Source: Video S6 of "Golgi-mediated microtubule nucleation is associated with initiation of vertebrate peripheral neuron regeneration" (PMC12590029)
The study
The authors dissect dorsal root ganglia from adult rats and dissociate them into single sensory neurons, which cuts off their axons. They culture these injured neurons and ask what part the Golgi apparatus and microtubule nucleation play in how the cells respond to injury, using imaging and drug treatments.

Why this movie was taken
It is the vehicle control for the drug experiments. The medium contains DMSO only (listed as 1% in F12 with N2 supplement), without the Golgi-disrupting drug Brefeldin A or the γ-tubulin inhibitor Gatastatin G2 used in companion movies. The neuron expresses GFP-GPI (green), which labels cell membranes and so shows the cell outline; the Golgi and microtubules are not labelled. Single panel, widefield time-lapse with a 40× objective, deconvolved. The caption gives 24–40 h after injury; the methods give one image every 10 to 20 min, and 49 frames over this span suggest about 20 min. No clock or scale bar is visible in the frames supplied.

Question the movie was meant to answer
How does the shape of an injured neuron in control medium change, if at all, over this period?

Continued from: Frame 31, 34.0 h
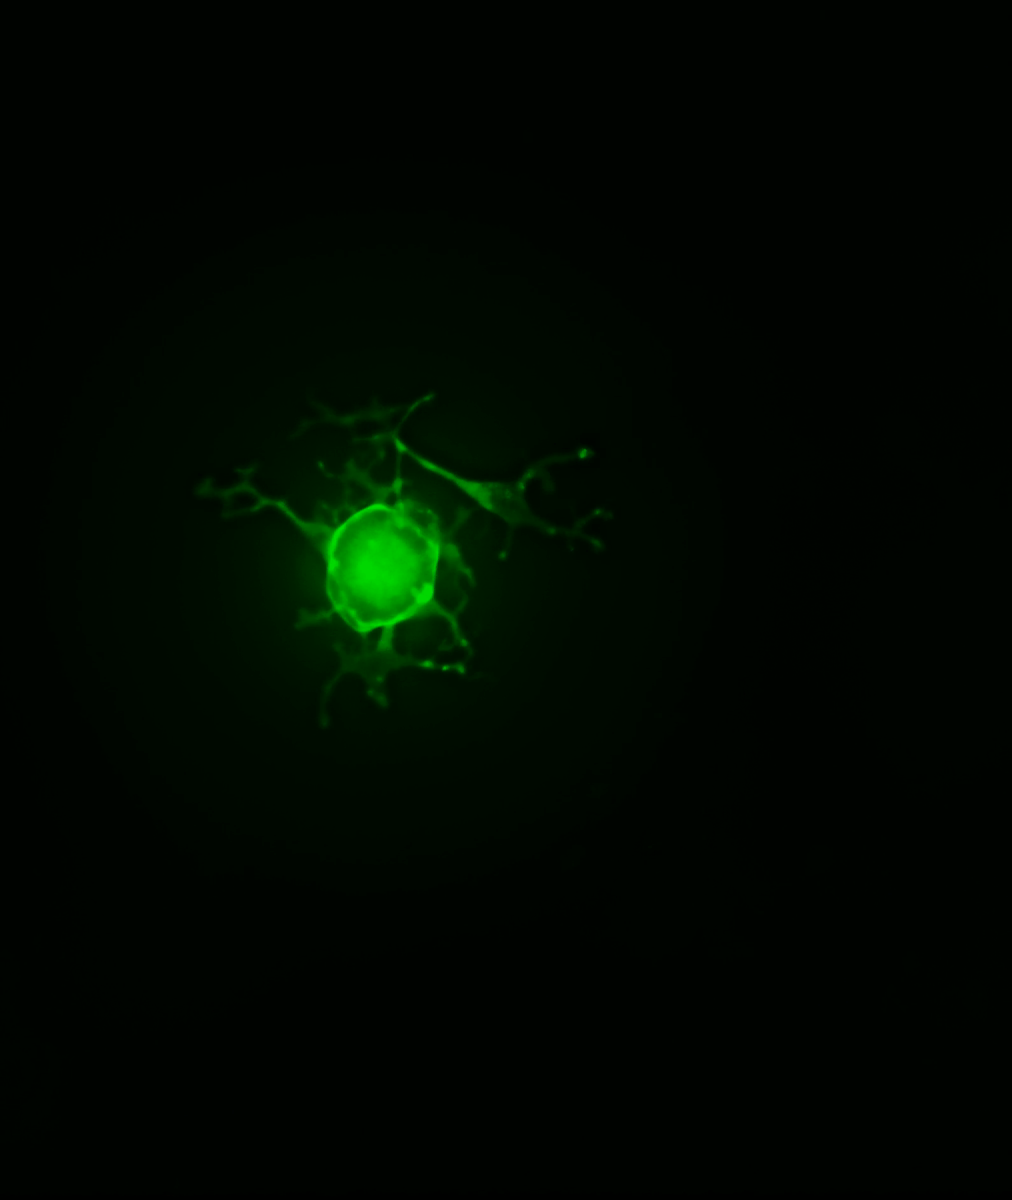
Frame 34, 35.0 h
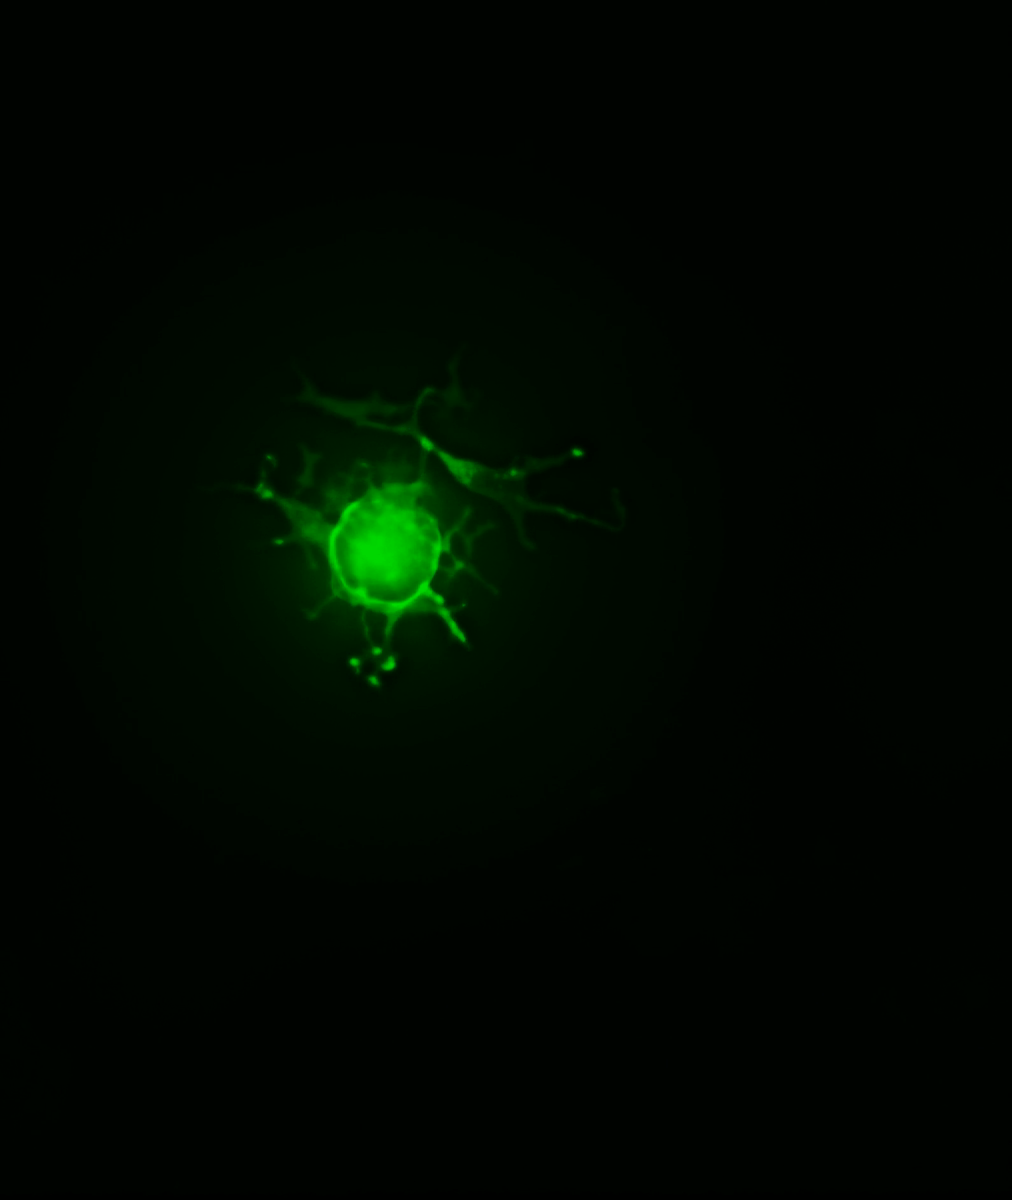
The neuron gives up much of its newest outgrowth while reshaping the rest, so the spread at 34 h was exploratory. The growth cone on the formerly bare margin shortens its fingers by 34.3 h and collapses by 34.7 h into bright beads near two thin strands. Its actin-rich web has probably lost adhesion and bunched into membrane remnants; whether every bead remains connected is unclear.

The opposite process withdraws its branched tip, but its base widens into a tapering web with side branches. The neighbouring short process becomes stouter, and fine branches spread from the margin facing the fork.

The triangular swelling moves back toward the stalk, so membrane and cytoplasm travel both ways along this arm. The cell body itself starts to shift toward the stalk's apex, by about a sixth of its width, just as the growth cone on its far side lets go; the stalk is probably pulling with less resistance. One distal branch still extends faintly farther. The sheet beside the apex lengthens and narrows, while another faint branch appears by 35 h. A cell body bulge returns at 34.3 h, then gives way to a speckled, fringed margin, suggesting continued membrane rearrangement.

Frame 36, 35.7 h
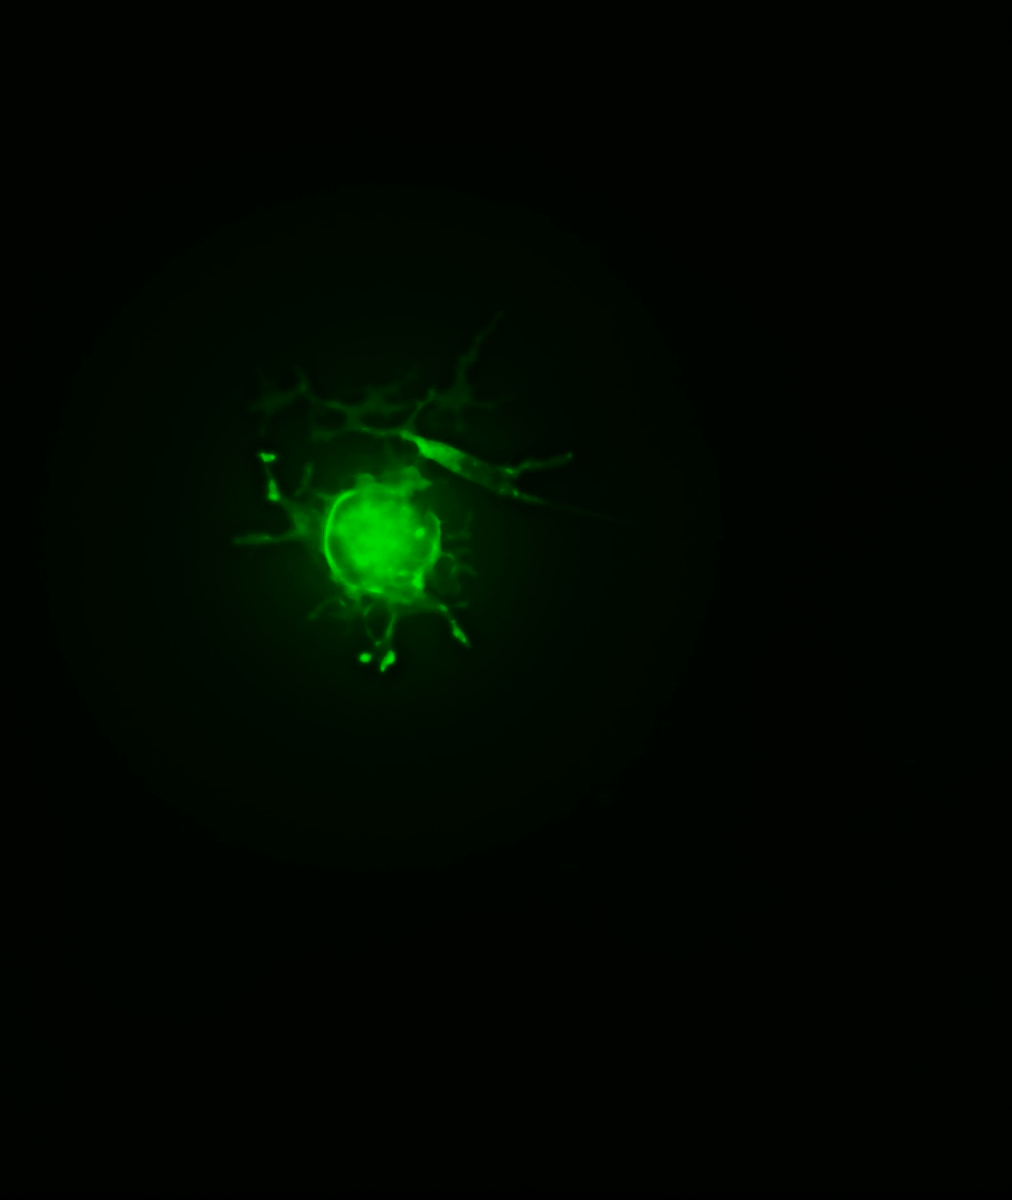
The neuron's fork shifts its material toward the stalk's apex, and outgrowth there increases. The swelling moves inward and fills a thick segment beside the apex by 35.3 h. Beyond it, the long sheet breaks up into a faint network of small webs by 35.7 h, while the neighbouring branch lengthens into a fine outward process. The distal arm loses a side finger and its outer tip thins, suggesting that one side gains membrane and cytoplasm at the other's expense.

The cell body keeps moving the same way, now about a quarter of its width since 34 h, and a ruffled lobe on its near margin reaches toward the swelling's inner end. The stalk becomes hard to see: it may be very thin, out of focus or broken, so supply from the cell body is uncertain. A separate labelled glial cell cannot be excluded.

The opposite process splits its outgrowth into a beaded arm and a longer, thicker one. At the collapsed growth cone, four beads become two by 35.7 h, probably through merging or retrieval. Branches facing the fork shorten, and the cell body's smooth rim opens into lobed, ruffled margins, so its rounding was temporary.

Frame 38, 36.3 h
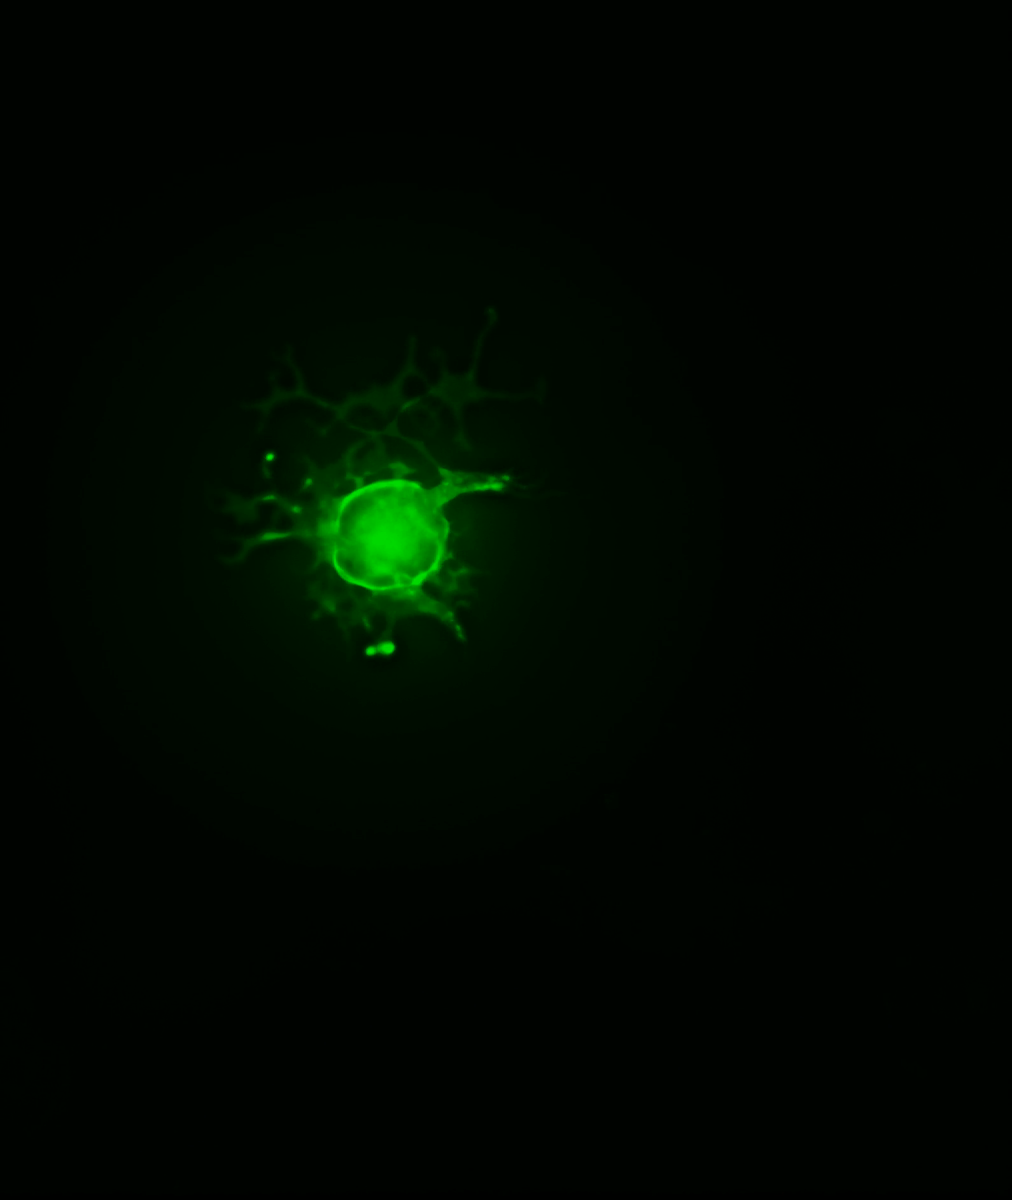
The neuron joins the fork's main swelling to its cell body and then draws it in, while its thin outer network stays spread. By 36.0 h a short, thick neck links the swelling to the margin where the ruffled lobe had reached toward it. The swelling's inner end has hardly moved by then, so the cell body's own shift and ruffling helped to close the gap. By 36.3 h the swelling has become a stout, tapering process rooted there, with its distal arm much shortened, probably by actin-myosin contraction. This makes a separate glial cell less likely, though overlap remains possible. The network keeps only a fine link to this base yet gains branches, one with a spread tip, so its adhesions probably resist the pull.

On the opposite side, the beaded arm collapses to scattered beads as the thicker arm forks and a faint sheet spreads nearby. The two beads at the collapsed growth cone draw together, favouring merging. The ruffled margin facing the fork gives way to a smooth, nearly continuous rim, so the cell body rounds again, while thin membrane fringes its far side. Retraction and exploration still coexist.

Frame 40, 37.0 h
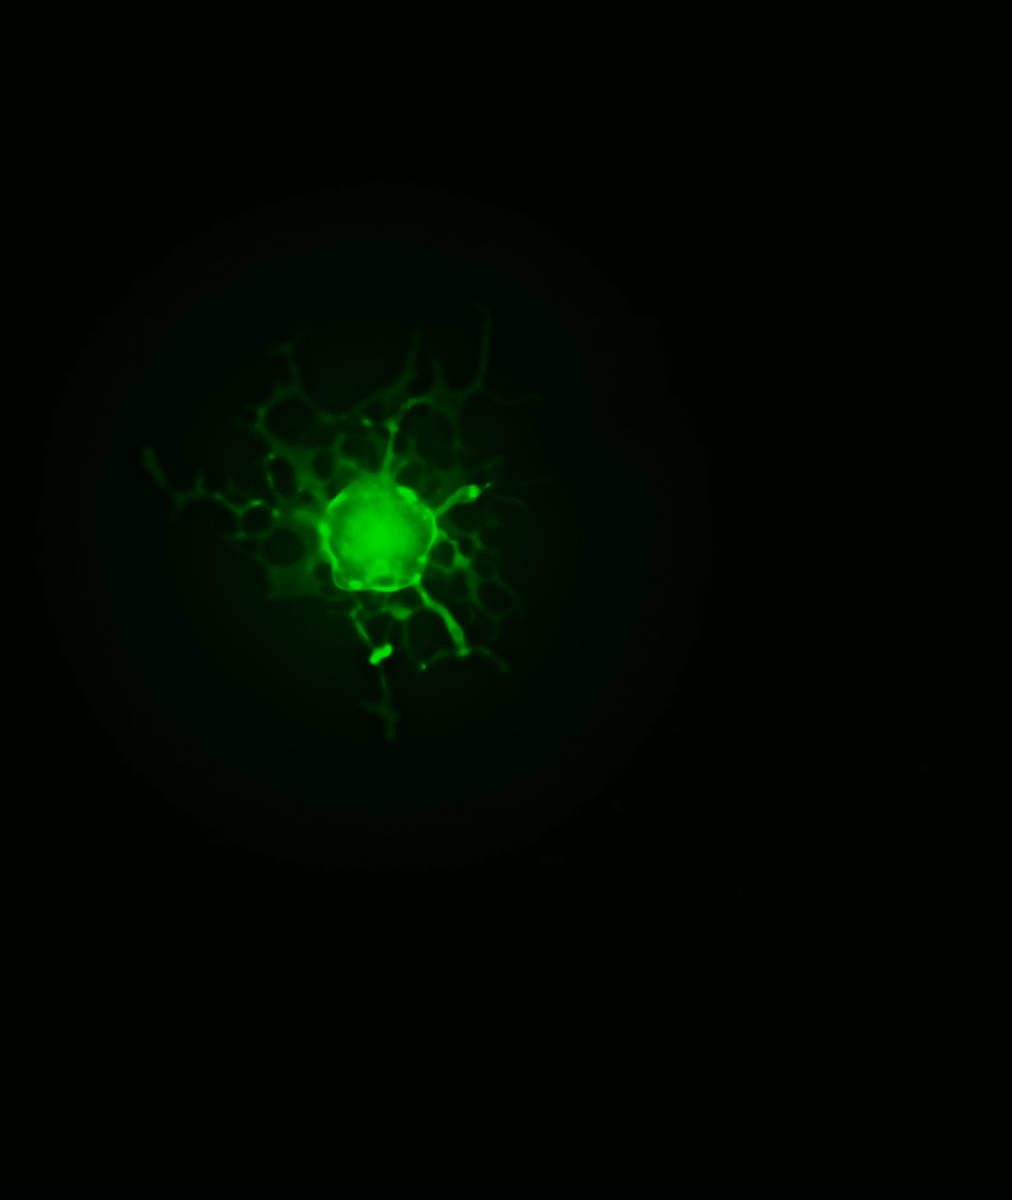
The neuron enters its broadest phase of outgrowth so far, spreading thin membrane around nearly all of its cell body, then opening it into a mesh. By 36.7 h faint sheets reach the outer network and fill gaps beside the opposite process; by 37.0 h rounded holes perforate them, leaving strands. Actin-rich lamellae probably spread first, then withdrew between adhesions.

The network's fine link thickens into a straight stalk whose root shifts along the cell body, away from the stout process, which shortens to a club. This suggests tension and renewed supply. The opposite process lengthens greatly, and the process beside the collapsed growth cone becomes a smooth shaft with branches at its tip, perhaps consolidating around microtubules.

A branched extension now passes beyond the fused beads, with a strand leading back toward the cell body, so the collapsed site probably stayed connected or is being reused. The cell body becomes angular where processes root, consistent with pulling. No axon dominates.

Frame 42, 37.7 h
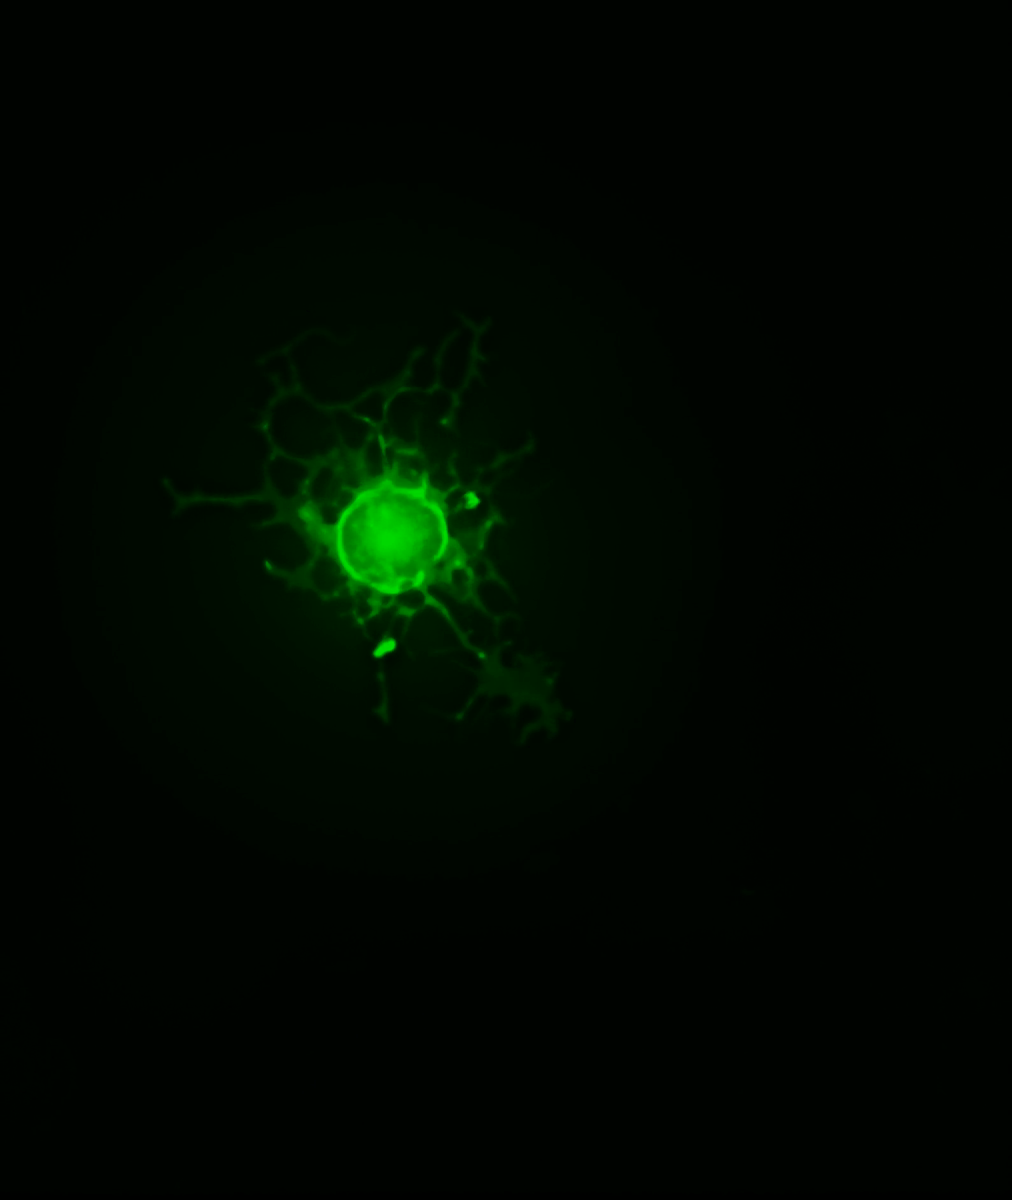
The neuron puts its fastest growth into the smooth shaft beside the collapsed growth cone. The shaft's tip forks into a small web by 37.3 h, then fans into a broad, thin sheet with a ragged edge by 37.7 h, while the shaft itself thins. This growth cone is already about as large as the sheet that spread at 33.3 h, but it sits at the end of a shaft instead of against the cell body. Actin probably drives the spread, with membrane coming from the shaft as well as new delivery. The earlier suggestion that microtubules had consolidated this shaft remains plausible but untested, and the 33.3 h sheet collapsed to beads in under an hour and a half, so size alone does not predict survival.

The clubbed process loses its visible neck and leaves a bright clump, much like the fused beads, so withdrawal may repeatedly leave membrane remnants; a very thin link could remain. The opposite process straightens from a kinked, beaded strand, suggesting tension on an adhered tip. Between the strands of the outer network, much of the thin membrane withdraws, and its stalk becomes finer. The cell body rounds again, with short spikes facing the network, consistent with fewer strong pulls at its margin.

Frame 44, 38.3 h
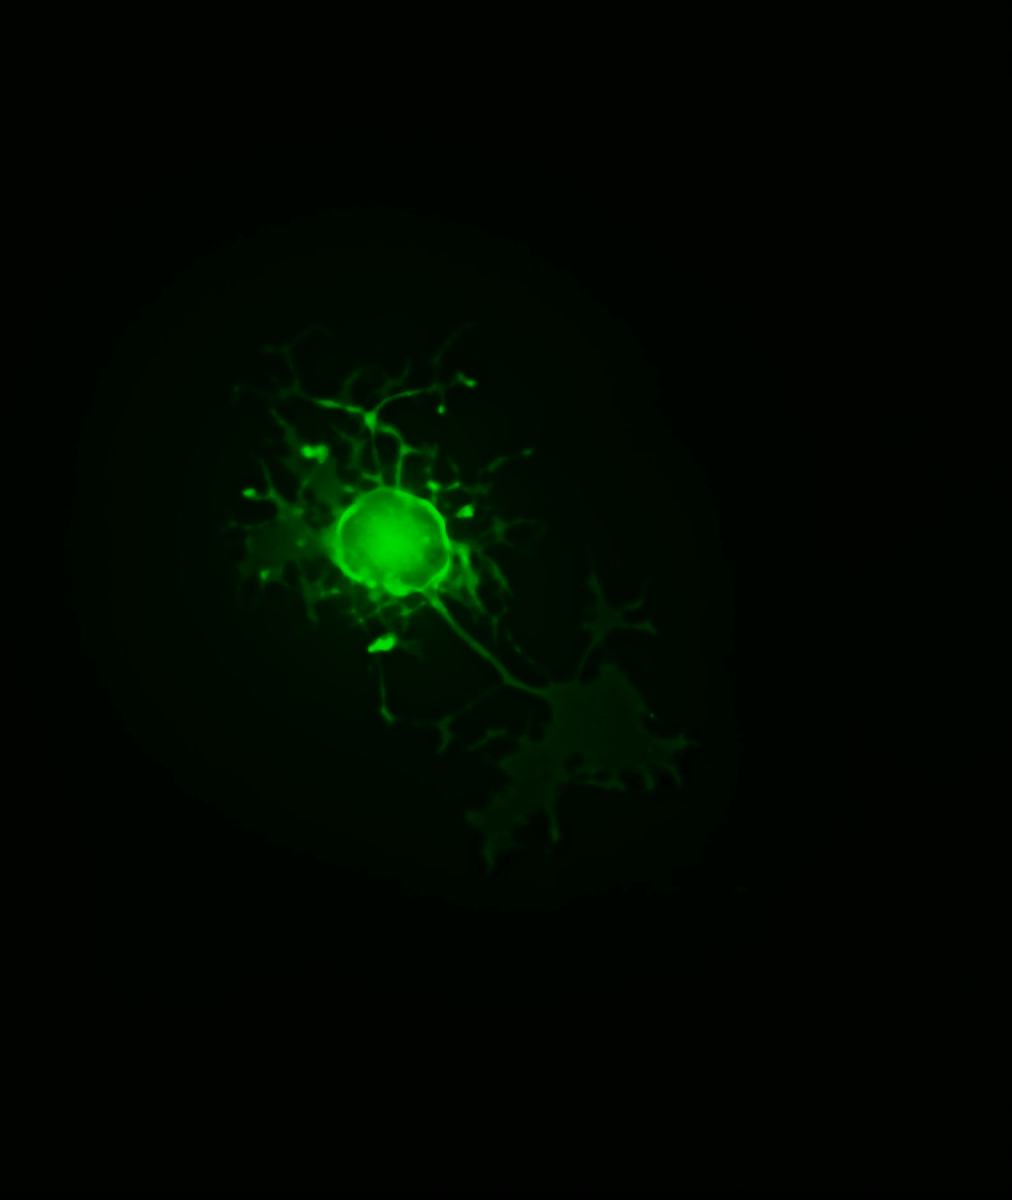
The neuron now favours one process, its strongest axon candidate so far. The shaft beside the fused beads nearly doubles in length, and its growth cone advances and spreads wider than the cell body, sending out a star-shaped side branch by 38.3 h. The shaft lengthens partly from the growth cone's rear: a side branch rooted there at 37.7 h now leaves from a bend in the shaft. This fits actin-driven spreading at the front with narrowing behind, probably around incoming microtubules. The cone has outgrown the earlier sheets that soon collapsed, but its persistence is unproven.

Meanwhile the opposite process withdraws, with bright beads along it at 38.0 h, then a short remnant. The outer network's loops open and its core condenses into brighter, thicker strands with clubbed ends, probably from tension after lost adhesion. In other neurons a leading process can suppress its rivals, but competition for membrane or cytoskeletal supply is only a guess here. Exploration continues, as a faint new sheet spreads near the withdrawn process's base.

